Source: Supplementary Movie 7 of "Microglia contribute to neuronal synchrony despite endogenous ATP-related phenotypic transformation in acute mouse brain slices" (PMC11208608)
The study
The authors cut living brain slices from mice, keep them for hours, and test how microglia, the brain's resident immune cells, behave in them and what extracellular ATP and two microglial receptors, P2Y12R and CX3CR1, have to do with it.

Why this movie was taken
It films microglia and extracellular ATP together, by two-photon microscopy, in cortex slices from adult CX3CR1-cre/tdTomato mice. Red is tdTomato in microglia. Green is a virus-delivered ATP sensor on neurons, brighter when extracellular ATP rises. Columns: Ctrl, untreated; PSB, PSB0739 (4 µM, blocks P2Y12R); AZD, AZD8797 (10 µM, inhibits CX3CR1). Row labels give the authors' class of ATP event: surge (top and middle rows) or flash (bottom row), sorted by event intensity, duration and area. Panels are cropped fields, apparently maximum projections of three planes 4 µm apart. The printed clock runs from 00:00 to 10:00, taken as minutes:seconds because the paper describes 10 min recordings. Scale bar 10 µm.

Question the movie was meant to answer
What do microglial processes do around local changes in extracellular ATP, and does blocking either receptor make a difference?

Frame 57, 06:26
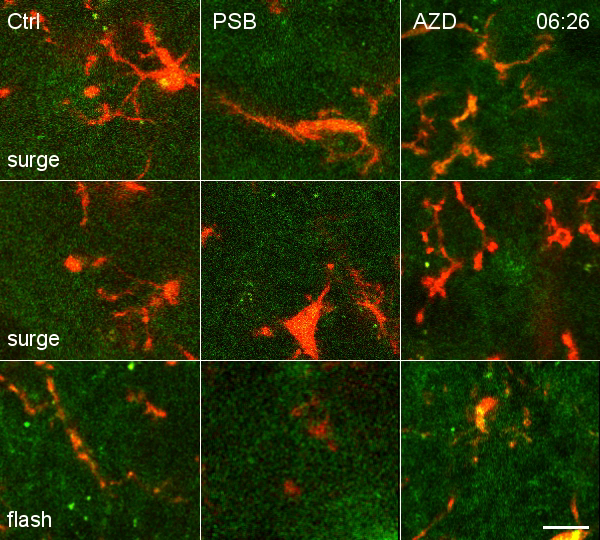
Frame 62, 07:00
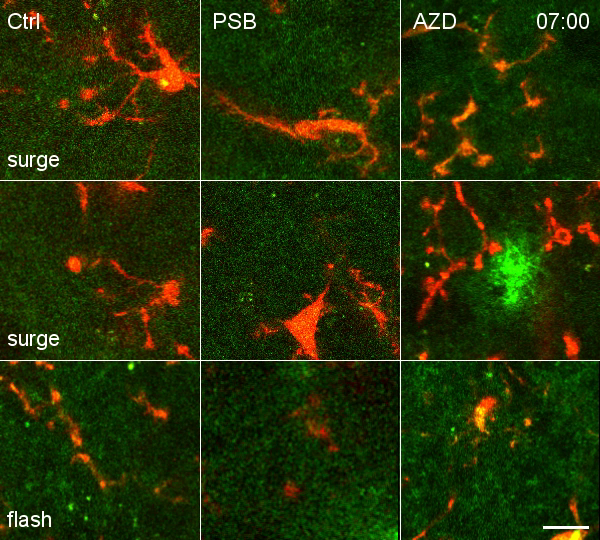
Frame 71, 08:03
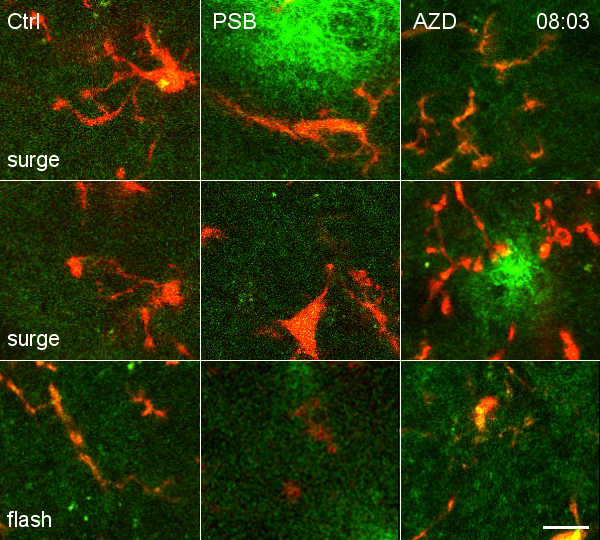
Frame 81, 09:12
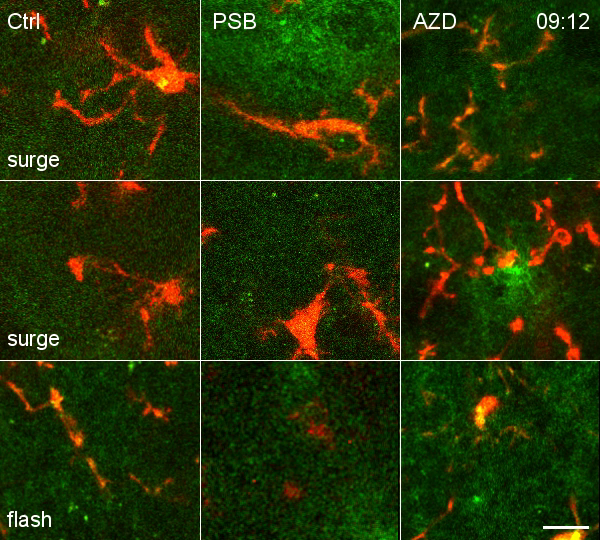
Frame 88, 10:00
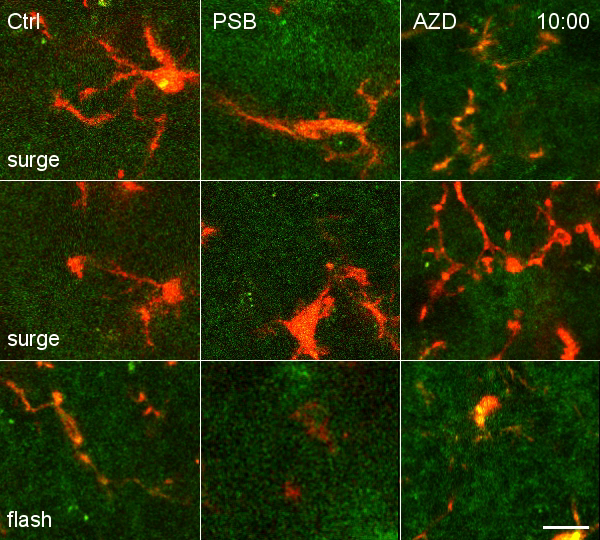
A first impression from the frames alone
A large ATP cloud keeps a fixed, spiky, radiating shape for over a minute instead of smoothing out. Seen: from about 07:00 the cloud has a bright core with fine filaments radiating outward and one rounded dark gap at its lower side. From about 07:28 to 08:16 its outline changes little, with a faint halo outside. Established: free ATP diffuses tens of micrometres in seconds, so a puff should become smooth and broad. Inference: the visible shape may be set by the releasing or sensing structure. A bushy astrocyte territory releasing over its fine processes is one option, and a tuft of sensor-bearing neurites around a cell body is another. The dark gap could be a soma or vessel. If the shape follows one astrocyte's domain, surges would be single-cell events, not point leaks.

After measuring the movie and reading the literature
Spiky ATP cloud mirrors the sensor-bearing neurites
One burst of ATP in a mouse brain slice stayed about 10 micrometres wide for over a minute, and its spiky look mostly repeats the fine pattern the ATP sensor already showed there before the burst, so its shape does not reveal which cell released the ATP.

Two tests limit this report. No astrocyte label exists, so the releasing cell cannot be tested. And my main reading holds fully for the reported surge only, 1 of 7 examined.

In the middle CX3CR1-inhibitor field a strong ATP surge appears near 07:00 between two microglial arbours. The first reader saw a spiky, radiating cloud that kept its shape, and suggested that the releasing or the sensing structure sets it.

The persistence is real. The cloud grows to about 5 µm half-maximum radius within four frames, stays at 4.5-5.3 µm to frame 73, and its core stays above half maximum for over two minutes. A faint halo keeps strengthening beyond 10 µm, so it is not frozen. Free ATP diffuses fast (established knowledge), so I infer continued release opposed by breakdown and spread; core clipping limits finer modelling. Four of six surges measured in this movie hold their size for a minute; one shrinks quickly. One event measured in Supplementary Movie 5 also holds its size.

The fine structure is real and fixed, but in this surge it adds little to what was there. Before the surge the same tissue shows the same texture (r = 0.91; shifted controls at most 0.13). The match weakens for older frames, yet equally in cloud-free tissue (inside 0.94, 0.80, 0.71; outside 0.94, 0.78, 0.68), as slow drift would give. The dark gap is visible at rest. The filaments are not spokes: radial alignment does not exceed that at other centres, while a synthetic spoke pattern is readily detected. The sensor is neuronal, so sensor-bearing neurites lit by ATP are the likeliest reading, about 80%.

Three results go against it. In the six other surges the inside match is lower than outside by 0.04-0.24, so the resting map does not explain all of their texture. Dividing by resting fluorescence cuts contrast from 0.21 to 0.13 with the nearest baseline and hardly at all with the earliest. And the nearest baseline holds some leftover ATP.

The source paper already reports sustained focal surges, thinks them astroglial and did not study the source. In the peer-review file its authors say the events depict astrocytic morphology and territory, unpublished. A review describes local ATP events of about 10 µm seen with sensor on astrocytes. What remains is a caution: with a neuronal sensor, this cloud's filaments cannot identify the releasing cell.

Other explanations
1. Filaments are fine processes of a releasing astrocyte. For: bushy look, repeat event at the same site (frames 36-43), authors' remark on astrocytic morphology and territory, and unexplained texture in 6 of 7 other-than-target comparisons, i.e. all 6 other surges. Against, for this surge: no texture beyond that at rest and no radial order, and a neuronal sensor. About 15% as main cause here. Whether an astrocyte is the ATP source is a separate question (about 60%, from prior literature, not these pixels).

2. The envelope is one astrocyte's domain. Needs an astrocyte label; cannot be run. Profiles fit a smooth Gaussian or exponential at 2.5-9% error for frames 63-73; a steady point source with decay fits poorly early (17-19%, frames 63-64) and better late (7-8%, frames 73-79). A finite-size source or sensor saturation would both do this. Cannot tell.

3. One brief point puff. Disfavoured: half-width stays 5-6 µm for over a minute. About 5%.

4. Slow sensor unbinding or display clipping makes the cloud seem frozen. Clipping is confined to the core; unbinding not tested. About 15% as main cause.

5. Compression or duplicated frames. Frame-to-frame differences stay 6.5-8.5 grey levels through the surge, so no duplicates. Compression as a contributor to correlation cannot be excluded, but it would not favour the unshifted resting map over shifted ones.

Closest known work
Nearest opened: PMC11208608 (source). Same: sustained focal surges, and in its peer-review file the astrocyte-shape idea. Left as new: only the test of one surge's texture against its resting sensor map, which is a caution about reading shape.

PMC10830686 (review, opened at passages): summarises Wu et al. 2022 (localised ATP events about 10 µm across in mouse cortex after LPS, sensor on astrocytes) and Hatashita et al. 2023 (spontaneous, varied astrocytic ATP release, mostly Ca2+-independent), and says rapid degradation may limit ATP spread. Same: local bounded events. Differs: sensor on astrocytes, no filament or F0 test described in those passages. The primary papers and Chen et al. 2022 were not found by my searches and not opened.

PMC7398694 (ATPOS; search opening only): in vivo extracellular ATP imaging with another sensor; not opened.

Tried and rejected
- Radial-spoke structure: failed against other centres, with a working positive control.
- Extending 'texture equals resting map' to all surges: failed in 6 of 7.
- F0 division as a clean filament test: inconclusive; contrast largely remains with the early baseline.
- Steady point-source profile with decay: poor fit early.
- Sector outline: spoiled by the microglia mask.
- Frame duplication: not seen.
- First script failed on a missing module.
- Searches for ATP flash or 'Inflares' primary papers gave no direct hit.

